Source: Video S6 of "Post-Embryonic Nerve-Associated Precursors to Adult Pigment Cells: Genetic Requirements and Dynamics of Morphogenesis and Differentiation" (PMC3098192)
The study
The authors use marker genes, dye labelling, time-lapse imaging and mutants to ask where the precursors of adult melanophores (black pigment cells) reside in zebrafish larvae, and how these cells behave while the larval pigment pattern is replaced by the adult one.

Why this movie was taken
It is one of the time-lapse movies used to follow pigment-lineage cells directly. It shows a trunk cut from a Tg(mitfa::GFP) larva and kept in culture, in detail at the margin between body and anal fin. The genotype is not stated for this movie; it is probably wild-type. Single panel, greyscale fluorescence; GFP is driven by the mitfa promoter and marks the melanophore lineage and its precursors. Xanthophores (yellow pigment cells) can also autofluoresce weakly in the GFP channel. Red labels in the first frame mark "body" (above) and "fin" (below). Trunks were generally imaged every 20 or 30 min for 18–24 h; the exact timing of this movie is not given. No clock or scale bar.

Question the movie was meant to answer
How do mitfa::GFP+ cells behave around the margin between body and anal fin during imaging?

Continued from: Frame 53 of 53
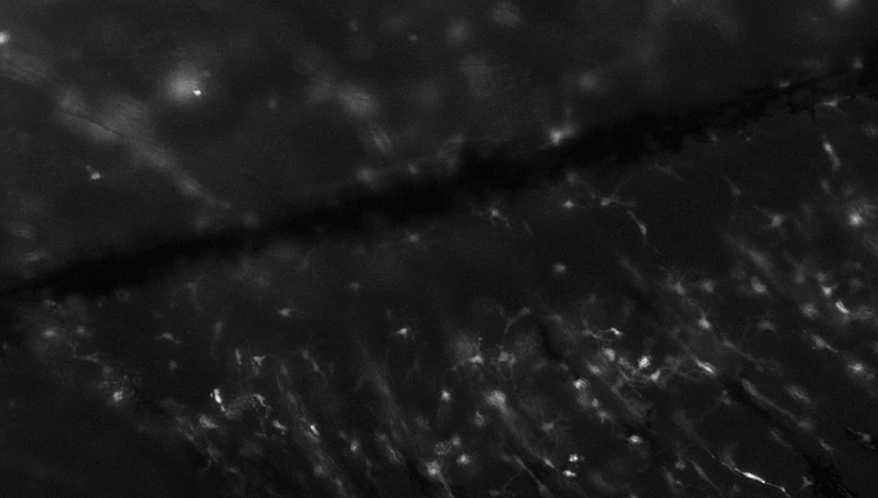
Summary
Mitfa::GFP marks neural crest-derived precursors and the melanophore lineage, which populate the skin and fin as the adult pattern forms. No clock is shown, and the opening image is held to frame 10. At 20–30 min per step, the remaining 43 steps would span roughly 14–21 h.

From frame 11, GFP+ cells crawl by extending a process, moving the body after it and retracting, probably through actin protrusion and actomyosin contraction. One flank cell moves along and then away from the melanophore band (frames 15–21), runs parallel to the margin to frame 26, then turns partly back. Most later movement is in the fin. There, cells travel deeper, back toward the margin or along it, often parallel to the rays, and briefly meet neighbours. One rounded cell is replaced by two at frame 19, probably by division, and the pair moves deeper together by frame 27. Other cells round up, break into specks and disappear while neighbours stay sharp (frames 24–26, 38–41, 42–43 and 49–51), which is probably cell death. Cells are still remodelling at frame 53.

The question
The movie answers this in good part. GFP+ cells near the margin are motile, repeatedly change shape and migrate in several directions. A cell leaves the band's fin-side edge and moves into the fin by frame 27, the best evidence for fin entry. In the opposite direction, one cell can be followed from the fin-side edge (frame 34), over the band, to its flank-side edge (frame 41), where it stays: about 2–3.5 h at 20–30 min per step. A second cell moves onto the band from the fin side but slides along it and fades (frames 34–42). A flank cell reaches the band and appears to turn back (frames 35–49). The margin is therefore passable and traffic is not simply outward.

No complete body-to-fin crossing can be traced. The possible one around frame 18 is doubtful, because the fin-side process was already faintly there before the flank cell vanished. Division is likely once, but the movie cannot establish lineage or adult fate.

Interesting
First, fin cells share an axis but not a direction, and the traced crossing runs from fin to body. Rays, nerves or vessels may provide a track without setting polarity. I am fairly confident of the alignment, less of its cause. Co-imaging these tissues, then ablating nerves or disrupting ray matrix, would test it.

Second, cells touch, overlap, then part or turn (frames 32–40 and 44–51). Several apparent divisions are better read this way. Contact repulsion could spread precursors through the fin. Confidence is low to moderate, since overlap in depth can mimic contact. Confocal stacks with mosaic membrane labels could compare headings before and after contact, then after ablating a neighbour.

Third, an isolated dark branched shape in the fin becomes distinct from about frame 24, and dark streaks lie along the rays by frame 53. Precursors could be melanising, existing melanophores could be dispersing melanin, or focus could have shifted. Confidence in new differentiation is low. Paired brightfield and GFP stacks of photoconverted precursors, with phenylthiourea to block new melanin and epinephrine to contract existing melanosomes, would separate these.

